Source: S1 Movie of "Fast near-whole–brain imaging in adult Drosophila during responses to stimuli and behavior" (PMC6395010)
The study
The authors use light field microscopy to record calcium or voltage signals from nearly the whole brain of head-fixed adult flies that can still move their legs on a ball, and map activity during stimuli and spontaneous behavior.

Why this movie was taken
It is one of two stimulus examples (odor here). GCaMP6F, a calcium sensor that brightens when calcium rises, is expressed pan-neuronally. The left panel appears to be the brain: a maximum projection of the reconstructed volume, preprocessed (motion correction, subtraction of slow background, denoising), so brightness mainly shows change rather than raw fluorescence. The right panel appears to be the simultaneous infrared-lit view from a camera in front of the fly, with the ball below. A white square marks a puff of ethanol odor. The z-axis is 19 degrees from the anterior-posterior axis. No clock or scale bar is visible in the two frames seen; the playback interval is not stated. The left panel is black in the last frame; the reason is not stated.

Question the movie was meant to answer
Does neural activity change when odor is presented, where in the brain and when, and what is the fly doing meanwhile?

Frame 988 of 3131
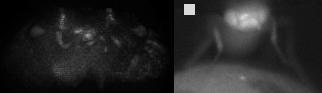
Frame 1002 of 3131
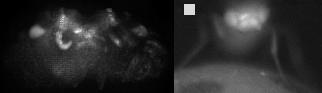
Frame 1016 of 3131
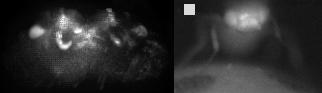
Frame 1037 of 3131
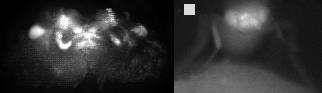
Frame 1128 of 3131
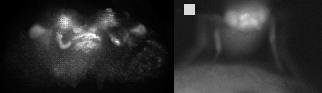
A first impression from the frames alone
Two parts of the presumed mushroom body loop separate: the straight limb is active alone at walking onset, the bend dominates during odor. Seen: at 1492 and 1520, just after walking resumes without odor, the straight limb is bright while the bend is almost dark. At 1002-1073, 1695-1789 and 2395-2414 the bend is as bright as or brighter than the limb. In quiet baseline (179, 448) the faint bend is visible too. Known: mushroom body lobes are divided into compartments, and their dopaminergic inputs can follow movement. Inference: the limb may include a movement- or arousal-linked compartment, or a neighbouring neuropil, while the bend mostly carries Kenyon cell odor output. The notes treat the loop as one unit. The limb lies where the reconstruction shows stripes, so artifact could inflate it.

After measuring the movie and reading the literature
Odor loop's "walking limb" mostly a display effect
In one fly, two parts of an odor-responsive loop look separate between odor puffs, most likely because background subtraction hides the part that answers odor more strongly; a clear limb-only rise followed only 1 of 4 odor-free walking starts.

The first reader saw a bent odor-responsive structure whose straight limb lit up alone as walking resumed, while the bend dominated during odor. The picture is right at the frames named. The walking explanation is not supported. The decisive check, the unsubtracted volume, could not be made, and everything here comes from one fly.

Minus local background, limb and bend are 18.5 and 1.1 at frames 1430-1500 but 49.0 and 76.8 in puff 2; in puff 3 they are nearly equal. A clear limb-only rise followed 1 of 4 testable odor-free walking onsets. The limb barely follows leg motion (r 0.14-0.17) but follows lateral horn (0.65-0.92) and the upper streak (0.83-0.95), as part of the olfactory pathway would.

Why does the bend look dark? The authors subtract a moving average, so a strong odor response digs a trough on both sides of itself. The dimming outside responses is the mirror image of the puff-1 map (r -0.96 rest with rest; -0.88 and -0.92 walk with walk). A trough model plus leg motion explains 63% of bend and 52% of limb variance outside responses; leg motion alone explains 2-3%. Ventral and striped control regions follow the legs instead. Fitted without frames 1225-1680, the model still predicts that stretch (r 0.88-0.90). Adding the trough back makes limb and bend similar, +19.3 and +23.8, then +29.5 and +31.6.

Several results go against this. Held-out residuals are about 7 units larger in the limb, roughly one standard deviation. The bend sits near the brightness of tissue below it, so add-back may flatter it, and it leaves the bend 10-15 too high in quieter windows. The best window, 8 s, is shorter than the stated 15-30 s, and longer windows fit worse. A common background does not remove the split at 1430-1630. That the bend is hidden by the maximum projection is inferred, not seen.

The C may be calyx or peduncle rather than lobe, judged by eye against the authors' maps. Their figures show mushroom body responses to odor and weak ones to walking, but do not split this loop. S2 and S3 lack the C, so repetition is untestable; S2 shows movement-like pairs.

Walking-linked mushroom body compartments are already known (PMC10168698). What remains is a processing caution and one small, unexplained limb excess.

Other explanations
1. Limb contains a walking- or arousal-linked compartment (about 7%). For: onset 1423; raw limb exceeds the tissue beside it at 2890-3110 (+10.2 vs +7.1) and 200-400 (+9.5 vs +7.2). Against: 1 of 4 onsets, leg r 0.14-0.17.
2. Limb and bend differ as olfactory elements (for example fibre tract or calyx sector), spontaneously active at 1430-1560 (about 15% as the main cause; may coexist with the main reading). For: lateral horn r 0.92, held-out excess of about 7 units, paper's lateral horn/antennal lobe/calyx trace rising near 53 s. Against: one event, and add-back equalises the two.
3. Brain movement (about 5%). For: S2 pairs. Against in S1: limb profile peaks at x59-60 in most windows, no red/blue pair at the limb.
4. Stripes alone (about 3%). The limb is striped, but limb vs ventral striped patch is r 0.28-0.36 and that patch follows legs.
5. Real inhibition of the bend after odor: cannot produce dimming that begins before puff 1, but may add after it; untested.

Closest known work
PMC6395010 (opened): same movie; whole mushroom body responds to odor and weakly to walking; projection neurons spontaneously active. No limb/bend comparison.
PMC10168698 (opened, passages): nearest paper for the proposed biology; walk-related mushroom body compartments, such as gamma3, in dopamine lines, citing earlier work. Same: compartment-specific walking activity. Differs: lobe compartments, cell-type-specific lines, no odor loop.
PMC8741211 (abstract only): APL normalises odor-evoked calyx activity; not walking.
Left as new: only a caution that subtraction around strong responses can mimic a split in this movie, and an unexplained limb excess in one event.

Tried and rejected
Walking-onset averaging: 1 of 4. Separate backgrounds make the bend seem to fall at 2887; raw bend rises 7.0 while tissue below rises 9.8. With a common background the limb still exceeds the bend at 1430-1630 (16.2/4.8, 22.1/9.9, 11.4/4.1), so the choice of background does not cause the split there. Box windows of 5, 15, 30 s fit worse. S2 and S3 as controls: no C shape. Saturation: 0.06% limb, 0.33% bend pixels. Search on moving-average undershoot: nothing useful. First plotting script failed and was rerun.

